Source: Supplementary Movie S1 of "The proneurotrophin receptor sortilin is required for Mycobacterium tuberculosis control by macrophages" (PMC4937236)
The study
The authors ask what sortilin, a transmembrane receptor that carries certain lysosomal proteins from the Golgi complex, does in macrophages that have taken up mycobacteria. They use cultured macrophages, mouse knockout macrophages and infected mice.

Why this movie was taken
It is the live-imaging part of the description of normal sortilin in macrophages. RAW 264.7 mouse macrophages were transfected with wild-type sortilin fused to EYFP (Sort/WT-EYFP, shown green). Medium containing Mycobacterium bovis BCG expressing DsRed (red channel) was added shortly before imaging. Only green signal is evident in the first and last frames; whether red bacteria appear in between was not checked. Single view, Leica SP5 confocal microscope, one frame every 20 s for 17 min; the printed clock runs from 00:00 to 17:00 (min:s). The length of the scale bar is not stated for the movie; bars in the matching figure are 10 µm.

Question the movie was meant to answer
Where is sortilin in the living macrophage over time, and does it associate with compartments containing mycobacteria or not?

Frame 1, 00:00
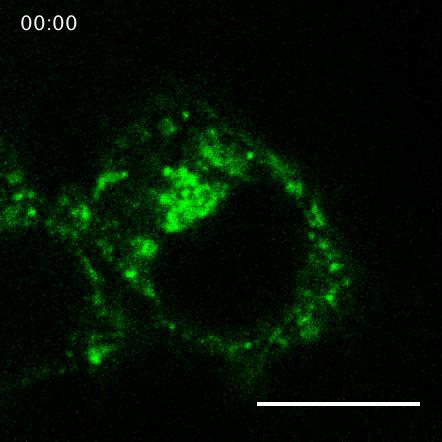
The macrophage is sorting lysosomal proteins, and sortilin is one of the receptors it uses. In other cells, sortilin binds cargo such as prosaposin and acid sphingomyelinase in the trans-Golgi network. Adaptors on its cytoplasmic tail load it into clathrin-coated carriers bound for endosomes, and retromer returns the emptied receptor to the Golgi. Most of the receptor is therefore inside the cell at any moment, with a small share at the plasma membrane. A macrophage that swallows a mycobacterium must turn the new phagosome into a degradative compartment by fusing it with endosomes and lysosomes, a process mycobacteria resist. The experiment asks whether sortilin-bearing carriers also reach that phagosome.

At the start, Sort/WT-EYFP is concentrated in a lumpy cluster pressed against one side of the large unlabelled nucleus, where the Golgi and its surrounding endosomes normally sit; without a Golgi marker, that identity is probable rather than shown. Smaller sortilin-bearing spots and patches lie in the thin cytoplasm around the nucleus and toward the cell edge, probably endosomes and transport carriers. Neighbouring cytoplasm contains similar spots. No DsRed bacteria are visible and no sortilin-ringed phagosome is evident, so this looks like the receptor's distribution before any detectable uptake in this optical plane.

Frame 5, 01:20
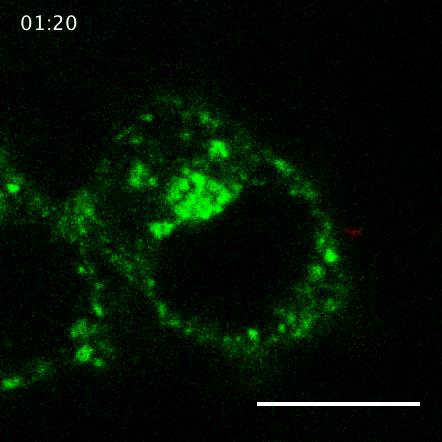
A mycobacterium has probably reached the macrophage, but the cell's sortilin traffic shows no response to it yet. A small, dim DsRed object appears faintly at 01:00 and more clearly by 01:20, just beyond the sortilin-bearing cytoplasm on the side of the nucleus away from the main cluster. It probably settled or drifted into the optical plane. Because the plasma membrane is unmarked, the bacterium could be free, bound to the surface or held in a thin ruffle. No Sort/WT-EYFP surrounds it, and the bright spots in the nearby cytoplasm resemble those present before it appeared.

Meanwhile the juxtanuclear cluster keeps its place while its outline changes, and the smaller spots rearrange from one frame to the next. This supports a stable Golgi-like store surrounded by mobile endosomes and carriers, although 20 s sampling is too coarse to follow most carriers individually or to separate travel from movement through focus. This exchange was already under way before the bacterium came into view, so it reflects ordinary traffic.

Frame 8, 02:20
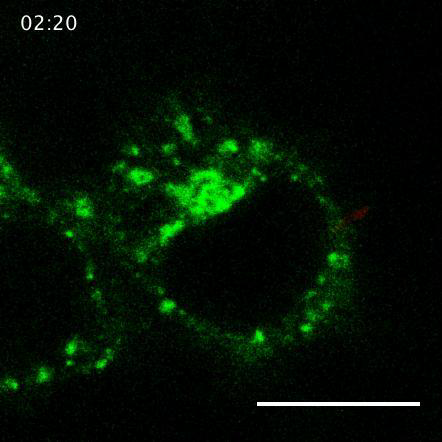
The mycobacterium is now probably held at the macrophage surface, the step before engulfment. The DsRed object stays beside the same stretch of cytoplasm, nearly fades at 02:00, then returns as a slanted rod with its dim inner end meeting the edge of the sortilin-bearing cytoplasm. A free bacterium would probably have drifted away, so end-on binding that lets the rod tilt through focus is likely; without a membrane marker, partial enclosure cannot be excluded.

Sortilin does not gather at this contact. The nearest bright Sort/WT-EYFP compartment lies a short way along the cell edge, close to where one sat before contact. Around the Golgi-like cluster, which remains in place, some compartments now appear as small rings, as expected if the receptor sits in the limiting membrane of endosomes, and a neighbouring piece lengthens along the nucleus, probably part of the Golgi ribbon. Ordinary sorting continues, with no visible redirection toward the bacterium.

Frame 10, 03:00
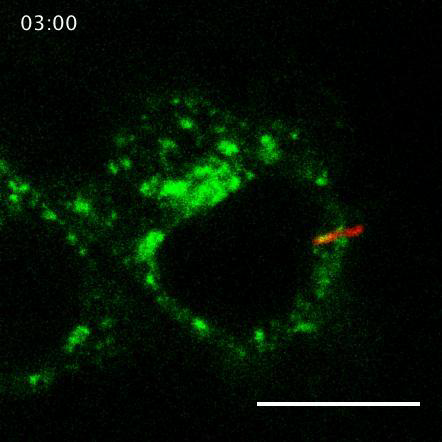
The macrophage is probably starting to engulf the mycobacterium, and sortilin overlaps it for the first time. By 02:40 the rod spans the cell margin, its inner half within the thin cytoplasm and its outer half still outside. By 03:00 the inner tip lies near the nuclear edge, and Sort/WT-EYFP signal coincides with the inner half only. The equally bright outer half lacks it, so DsRed bleed-through is an unlikely cause.

Sortilin carriers may be meeting a forming phagocytic cup; in other phagocytosis, endosomal membrane is delivered to cups before they close. The overlap is one frame old and patchy, with no ring around the rod, so a bacterium lying over or under sortilin-bearing cytoplasm would look the same. Tilting into focus could also mimic entry.

Across the cell, the piece beside the Golgi-like cluster compacts, then sits farther along the nucleus with a wider gap, so it may be a large carrier or endosome rather than Golgi ribbon. The cluster itself stays put.

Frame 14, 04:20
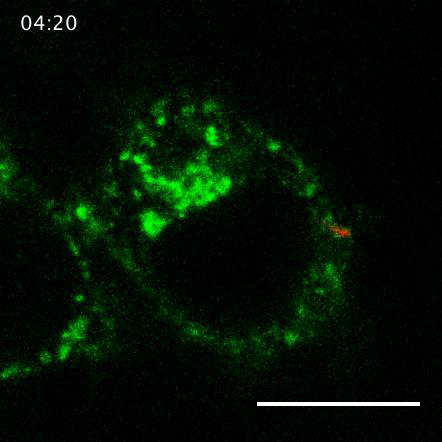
The macrophage still holds the mycobacterium at its margin and may be drawing it in, but sortilin has not formed a coat around it. At 03:20 the rod's inner end reaches over the nuclear edge. The rod then swings to the opposite slant and its visible inner part dims and shortens, while its outer end comes roughly level with the sortilin-bearing cytoplasm. Engulfment of a pivoting rod would fit, but so would a surface-bound rod tilting out of focus; the shortening is not evidence of degradation.

Sort/WT-EYFP touches the rod in changing places: small patches along it at 03:20, near its outer end at 03:40, and beside its inner end by 04:20. This weakens the idea of stable recruitment at 03:00 and favours brief contacts or chance overlap with passing carriers.

The separate perinuclear piece moves back toward the Golgi-like cluster and rounds up. By 04:20 a beaded strand extends from the cluster, either a tubule or aligned endosomes, so ordinary sortilin traffic continues.

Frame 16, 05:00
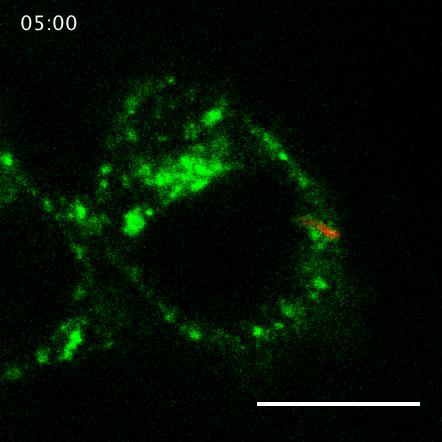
The macrophage still holds the mycobacterium, which now moves with it, and sortilin-bearing compartments lie close beside it without enclosing it. The rod dims at 04:40, then by 05:00 shows as a longer rod, its inner end over the nuclear edge and its outer end about level with the sortilin-bearing margin. Nearby cytoplasm and the nuclear edge shift inward similarly while the neighbouring cell stays put, so the rod is attached or inside, but this is not by itself evidence of entry. The regained length confirms that the earlier shortening came from tilt or focus.

Sort/WT-EYFP patches lie near the outer end at 04:40, then beneath the rod's middle and faintly at its inner tip by 05:00. Repeated proximity is suggestive, but similar spots line the whole margin, so chance contact remains possible.

Near the Golgi-like cluster, the beaded strand breaks into separate spots, favouring aligned endosomes over a lasting tubule. A thin strand appears briefly at 04:40, probably a transient tubular carrier, and the large perinuclear compartment moves away again.

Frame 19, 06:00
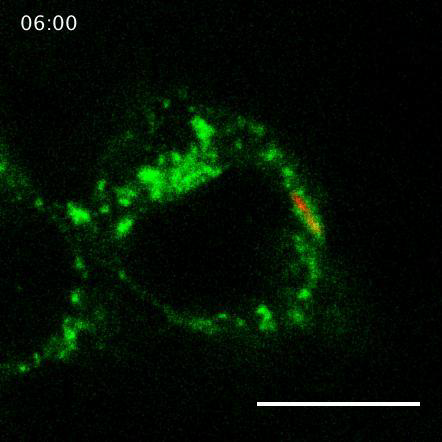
The macrophage has probably taken the mycobacterium in, and sortilin-bearing membrane now sheathes most of it. Between 05:20 and 06:00 the rod turns from crossing the margin to lying parallel with it, squeezed between the nucleus and the cell edge. At 05:20 a bright sortilin compartment sits at each end. By 05:40 and 06:00 Sort/WT-EYFP runs along both long sides and around the inner tip, bordering more than four-fifths of the rod's outline, against less than a third up to 05:00.

Endosomes may be docking along a new, tight phagosome and passing receptor into its membrane, so the brief contacts favoured at 04:20 no longer describe the relationship. Crowding is a weaker explanation, because this margin showed no comparable two-sided lining before the rod turned. A chain of endosomes squeezed against the rod could still look similar, the signal also overlaps the rod's middle, and one plane cannot show fusion. Lining on the outward side fits a rod surrounded by cytoplasm, although a rod pressed onto the cell above or below this plane is not excluded.

The Golgi-like cluster stays in place, so the store is not visibly relocating toward the bacterium.

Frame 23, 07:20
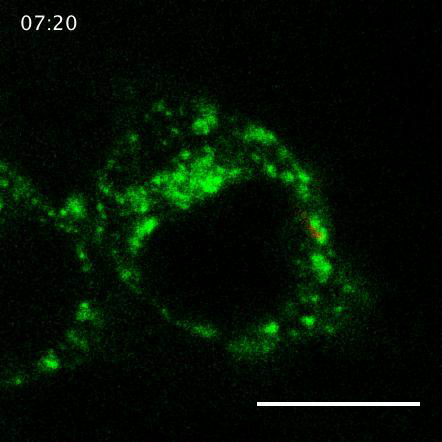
The macrophage keeps a sortilin-bearing sheath around its mycobacterium until about 07:00, then loses it from one side. At 06:20 and 06:40 Sort/WT-EYFP lines both long sides of the rod and is brighter beside it than over its middle, as expected if receptor lies in a membrane around the bacterium. At 07:00 both sides are still lined, most strongly outward. The two-sided pattern has therefore lasted about 1.5 minutes, longer than any earlier contact, and makes recruitment to a young phagosome the likeliest reading. Closely packed endosomes remain possible, since no membrane marker shows fusion.

By 07:20 the nuclear side has lost its lining, while bright compartments remain on the outward side of the rod's visible part. The receptor may be gathering into carriers that leave the phagosome, or the rod may be turning away: DsRed fades from its inner end after 06:40, leaving a faint stub. Tilt or movement out of focus is likeliest for that fading, since the signal has faded and returned before; killing cannot be inferred.

The Golgi-like cluster stays beside the nucleus, while sortilin spots appear in a faint cytoplasmic bulge farther along the margin, probably a spreading ruffle.

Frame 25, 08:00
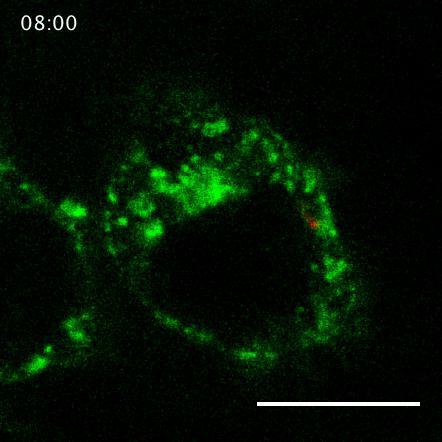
The macrophage's mycobacterium now lies deeper than the sortilin-bearing cytoplasm at the cell edge, which strengthens the case for internalisation, though a rod above or below this plane is not excluded. The dim DsRed stub stays against the nuclear edge while the Sort/WT-EYFP strip outside it shifts outward, leaving cytoplasm between bacterium and margin.

The sortilin sheath is gone. At 07:40 signal remains on the outward side and near the outer tip; by 08:00 sortilin forms only an outward arc, touching near that tip and separated from the rod farther in. Receptor may have been retrieved from the phagosome in carriers, as retromer does from endosomes in other cells, or compartments pressed against the rod may have dispersed as the cytoplasm widened. Because the rod is also short and dim here, part of the sheath may simply have left the plane with it.

The Golgi-like cluster stays put but becomes more compact. Beside it, a compartment shows a ring at 07:40, fitting receptor in an endosome's limiting membrane, and the perinuclear piece rounds up again.

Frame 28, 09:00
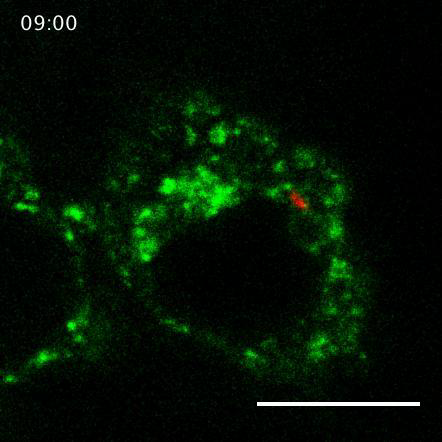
The macrophage is now moving the mycobacterium deeper into its cytoplasm, the strongest sign so far that it has been internalised. From 08:20 to 09:00 the rod shifts stepwise along the nuclear edge toward the Golgi-like cluster, about 1 µm if the bar is 10 µm, while the sortilin-lined margin moves outward and the cytoplasm between them widens. That pace resembles the roughly 30 nm/s of phagosomes in J774 macrophages, where dynein contributes more to large phagosomes and actin more to small ones [PMC5719076]; cytoplasmic flow or cell reshaping could also move it. The DsRed rod brightens and lengthens again, so its earlier fading was probably tilt or focus.

Sortilin contacts the bacterium only locally. Small Sort/WT-EYFP compartments lie near its leading end at 08:20, and by 09:00 a short row of them abuts that end, facing the cluster, with weak overlap at the opposite tip. No sheath is present and fusion is unproven.

Beside the rod's trailing end, a faint sortilin outline about 2 µm across encloses a dark space at 09:00, probably a large vacuole partly out of focus. The cluster stays in place but looks lumpier, as expected if membranes within it are rearranging.

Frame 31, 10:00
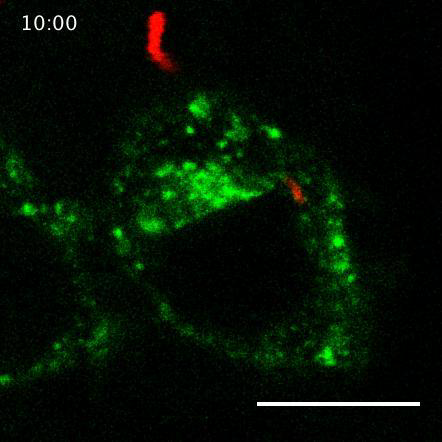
The macrophage's Golgi-like sortilin store now reaches along the nuclear edge toward the mycobacterium, but the sheath seen after uptake does not re-form. At 09:20 a beaded strand extends from the cluster toward the rod, and Sort/WT-EYFP overlaps the rod's leading tip. By 09:40 only faint overlap lies along the rod, and by 10:00 the cluster tapers into a wedge ending just short of it, with little overlap left. The strand could be carriers or a tubule heading for the phagosome, but the nearby perinuclear piece also closes on the cluster's opposite side, so general Golgi and endosome remodelling would explain the wedge too. The rod itself moves little, so its inward travel has slowed or paused; its brief lengthening at 09:40 again fits tilt. The faint vacuole outline beside it persists at 09:20, then is no longer clear.

More DsRed bacteria arrive: small objects beside the cell at 09:20 and 09:40, then a bright, bent rod well outside it. They may be different bacteria or one drifting. Sortilin does not gather at any of them, as expected before uptake.

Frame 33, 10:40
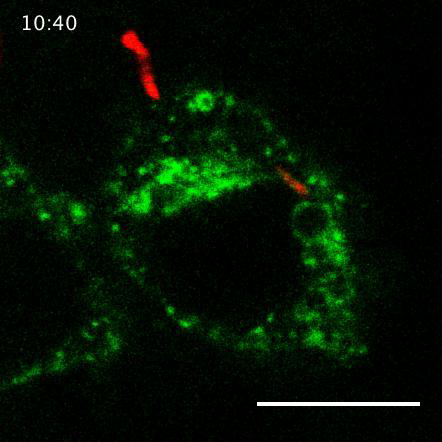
The macrophage now shows a large sortilin-bearing vacuole beside the mycobacterium, while the bacterium itself has only faint sortilin along it. At 10:20 a faint Sort/WT-EYFP outline lies next to the rod's end farther from the Golgi-like cluster, and by 10:40 it is a nearly complete ring, about 2 µm across if the bar is 10 µm, with a dark lumen and no DsRed inside. A fainter ring of similar size lay in almost the same place at 09:00 and 09:20, so the vacuole has probably come back into focus rather than formed here. It is probably a swollen endosome or macropinosome with receptor in its membrane. A roomy extension of the phagosome is possible, but no continuity with the rod is resolved. The ring shows that a sortilin-lined membrane of this size is detectable here, so the rod's present lack of a coat is more meaningful, although a tight phagosome is harder to resolve.

The rod tilts and lengthens with little travel. The cluster's bright wedge recedes slightly and the perinuclear piece nearly joins it, favouring general remodelling over directed delivery. The outside bacterium nears the cell edge, without sortilin gathering at its tip.

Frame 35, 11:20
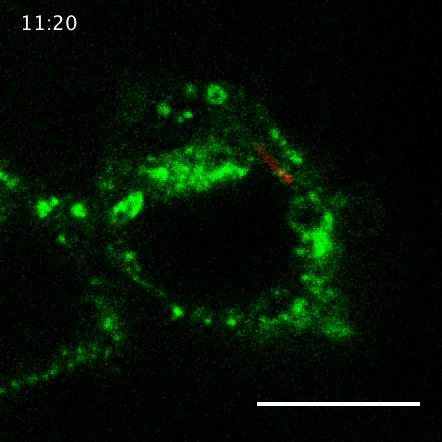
The macrophage keeps its internalised mycobacterium close to the Golgi-like cluster, with sortilin now touching it only in passing. At 11:00 beaded Sort/WT-EYFP reaches from the cluster to the rod's leading end. By 11:20 that contact has gone, and one small patch overlaps the rod near its opposite end instead. Shifting contact fits carriers visiting the phagosome, or crossing it in this plane, better than receptor retained in its membrane.

The rod moves farther toward the cluster, partly with the shifting cell, and its gap from the sortilin-lined vacuole widens. That makes the vacuole less likely to be an extension of the phagosome. Next to the vacuole the cell edge carries a very faint sortilin-bearing projection, which at 11:20 encloses a rounded space. It is probably a ruffle or forming macropinocytic cup with a little receptor at the surface, which would fit a macropinosome origin for the vacuole without showing it.

The perinuclear piece rounds up, then separates from the cluster and shows a dark lumen, supporting a large endosome rather than Golgi ribbon. A smaller sortilin ring persists in the outer cytoplasm. The outside bacterium recedes at 11:00 and is gone by 11:20, so it probably never bound firmly, unlike the first.

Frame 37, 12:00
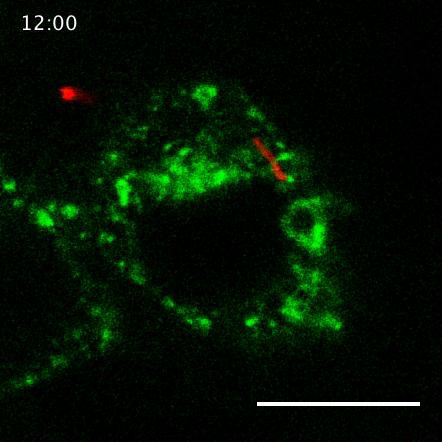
The macrophage's sortilin-lined vacuole may be gaining receptor-bearing membrane, while the mycobacterium beside it has no coat. The vacuole's outline is thin at 11:40, but by 12:00 it is a thick, nearly continuous Sort/WT-EYFP ring with a smaller-looking lumen. The bright compartment next to it now presses against its outward side, so endosomes may be docking or fusing there. A shift toward the vacuole's top or bottom would thicken the ring and shrink the lumen too, so membrane gain is only one reading. The faint projection outside the vacuole shrinks over these frames, as a ruffle does when it collapses or closes.

The rod hardly travels and regains length. Small sortilin compartments lie beside its outward side and far tip at 11:40 and touch both places by 12:00. This contact is more than one-frame overlap, but it stays spotty, favouring visiting carriers over receptor held in the phagosome membrane.

The perinuclear piece loses its visible lumen, and a thin bridge seems to link it to the Golgi-like cluster by 12:00, so Golgi ribbon is again possible. Another bright DsRed object shifts position well outside the cell, probably free, with no sortilin response.

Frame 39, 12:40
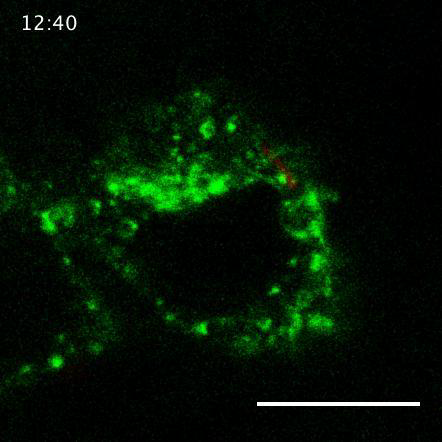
The macrophage keeps sortilin-bearing compartments in contact with one end of its mycobacterium, a local contact far smaller than the sheath seen just after uptake. At 12:20 Sort/WT-EYFP overlaps the tip facing the vacuole, while a bright compartment sits just to its nuclear side; by 12:40 that compartment, or a similar one, abuts the rod near the tip, with faint signal along its length. Repeated docking, or brief fusion, at a young phagosome would fit, but contact this limited is also expected by chance in this crowded cytoplasm. The rod shifts slightly away from the Golgi-like cluster and dims, probably leaving focus, so inward transport is not progressing here.

The vacuole's ring is brightest at 12:20, then thinner and patchy by 12:40 while its lumen looks brighter, as expected when the plane passes nearer its top or bottom; a change in membrane content need not be involved.

The cluster looks fragmented at 12:20, then forms a dense band that takes in the perinuclear piece, favouring Golgi ribbon over a separate endosome. The outside bacterium drifts from view, confirming it was free.

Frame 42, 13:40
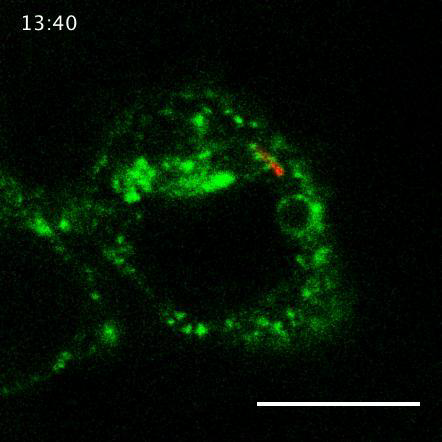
The macrophage now brings sortilin along about half of the mycobacterium, the most extensive contact since it left the cell margin. At 13:00 two bright Sort/WT-EYFP compartments abut the rod, one at each end. By 13:20 they are gone and weaker signal flanks the half farther from the vacuole, and by 13:40 it overlaps that half and its tip. The brightest DsRed end lacks sortilin, arguing against bleed-through. Carriers may have docked and passed receptor into part of the phagosome membrane, but compartments above or below the rod could look similar, and fusion is not resolved.

The rod shifts slightly back toward the Golgi-like cluster, leaving the vacuole behind. The vacuole now shows a thin, complete sortilin ring, so it is probably a separate endosome or macropinosome; its earlier patchiness was likely focus.

The cluster's dense band divides into two lumps, so its continuity at 12:40 was weak evidence for Golgi ribbon.

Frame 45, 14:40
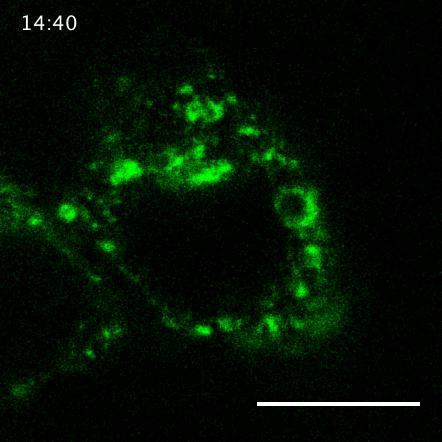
The macrophage's mycobacterium has probably moved or tilted out of the optical plane, so its contact with sortilin can no longer be judged. By 14:00 the DsRed rod is a dim spot, as expected of a rod seen end-on or leaving focus, and by 14:20 it is gone. That is too quick for degradation to be likely, and the rod has faded and returned before.

At 14:00 a small sortilin compartment touches the spot and a faint arc curves past its outward side. The arc could be part of a phagosome membrane, but it does not persist as a ring. By 14:40 a row of sortilin spots occupies the bacterium's former area without DsRed, so the half-length overlap at 13:40 is weaker evidence for transfer into the phagosome.

The vacuole keeps its sortilin ring, with a smaller-looking lumen, after the rod is lost, further supporting a separate organelle. In the outer cytoplasm, a compartment enlarges, then resolves into adjoining ring-like lobes, probably clustered or fusing endosomes. The Golgi-like cluster stays in place.

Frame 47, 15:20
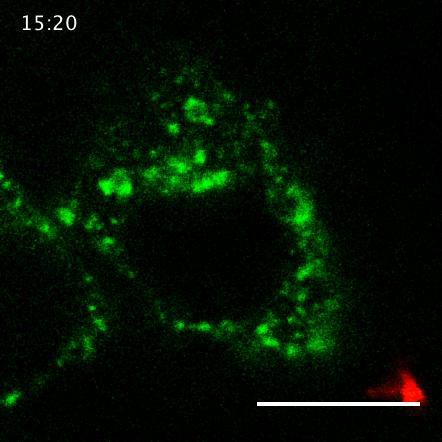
The macrophage keeps remodelling its sortilin-bearing endosomes with no mycobacterium visible inside it, so this activity does not need one nearby. Beside the Golgi-like cluster, a small Sort/WT-EYFP ring is clear at 15:00 but only a bright spot remains by 15:20, as if an endosome passed through this plane or changed shape. The perinuclear piece shows a dark lumen, then splits into adjoining lobes, again favouring clustered endosomes over Golgi ribbon. In the outer cytoplasm, the paired lobes become one ring with a small attached spot, which fits fusion or one lobe leaving focus.

The large vacuole's ring thickens on its outward side, then loses most of its outline, leaving a bright patch and a faint inner edge. It may be shrinking or tubulating, but its outline has faded and recovered before.

A DsRed object brightens well outside the cell, probably a free bacterium or small clump; nearby sortilin does not visibly redirect toward it.

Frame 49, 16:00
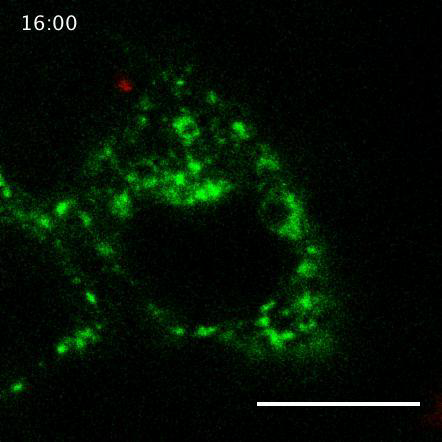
The macrophage's large endosomes keep their sortilin-bearing membranes while their shapes and contacts change. The large vacuole has no clear outline at 15:40, but by 16:00 Sort/WT-EYFP again encloses its dark lumen, thickest toward the cell margin. Its return corrects my suggestion at 15:20 that it might be shrinking or tubulating; passage through focus is likelier. In the outer cytoplasm, the smaller ring loses its attached spot and is complete at 15:40, then becomes thicker and lopsided. Fusion or detachment of the spot would fit, as would a focal shift. The lobed perinuclear piece opens out, then compacts, while the Golgi-like cluster stays in place.

A dim DsRed rod appears at the edge of the outer cytoplasm at 15:40, with slight sortilin overlap at one end, then shows as a compact spot farther out without overlap. It is probably another bacterium brushing or settling near the surface, not the lost one. The bright object outside the cell moves away, confirming it was free.

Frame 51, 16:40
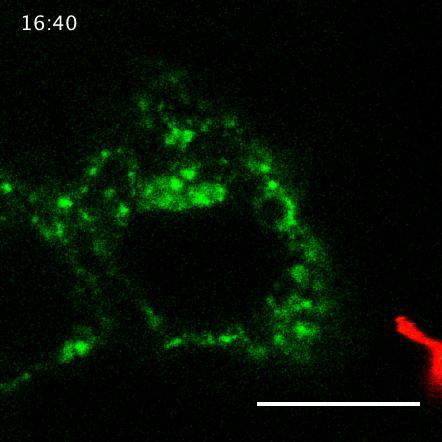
The macrophage continues its ordinary sortilin traffic as more mycobacteria come near, with no sign that an extracellular bacterium redirects the receptor. A bright, bent DsRed body enters well outside the cell at 16:40, where only a dim edge showed before. It is probably a drifting clump, since BCG readily aggregates, and this is too fast for growth. In the nearest cytoplasm, an arc of Sort/WT-EYFP compartments had already dispersed into scattered spots by 16:20, before the clump came in. The small bacterium near the outer cytoplasm shifts and fades, then disappears, so firm binding is unlikely.

The vacuole keeps its dark lumen and sortilin-bearing outline, strongest toward the cell margin, though its thick outward patch thins by 16:20. The outer endosome's ring becomes adjoining lobes by 16:40, reflecting remodelling or a new focal slice. The Golgi-like cluster stays put as a dense band, while the perinuclear piece is reduced to a small spot. The first bacterium has not returned, so its phagosome's later sortilin content remains unknown.

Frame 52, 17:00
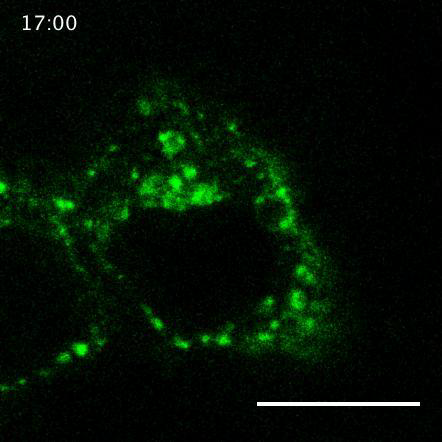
The macrophage ends the movie with its sortilin traffic still running and no bacterium in this plane. The DsRed clump outside the cell is gone within 20 s, confirming that it was unattached. The nearest Sort/WT-EYFP compartments change from a patchy mesh into more discrete spots without shifting toward it, like the exchange seen throughout.

The large vacuole keeps its dark lumen, but sortilin on its membrane now looks beaded, with bright spots on the side toward the cell margin and one on the nuclear side. These could be receptor-rich domains or docked endosomes. The outer lobes again form a small ring, so focus or reversible reshaping is likelier than fusion. The Golgi-like cluster becomes lumpier but stays in place.

Overall, sortilin occupies a stable juxtanuclear store and mobile endosomes. It sheathed the probably internalised bacterium for between one and two minutes, from about 05:20 to 07:00, then touched it only locally. That supports early, transient association with a young phagosome; fusion, or receptor held there for longer, is not shown.

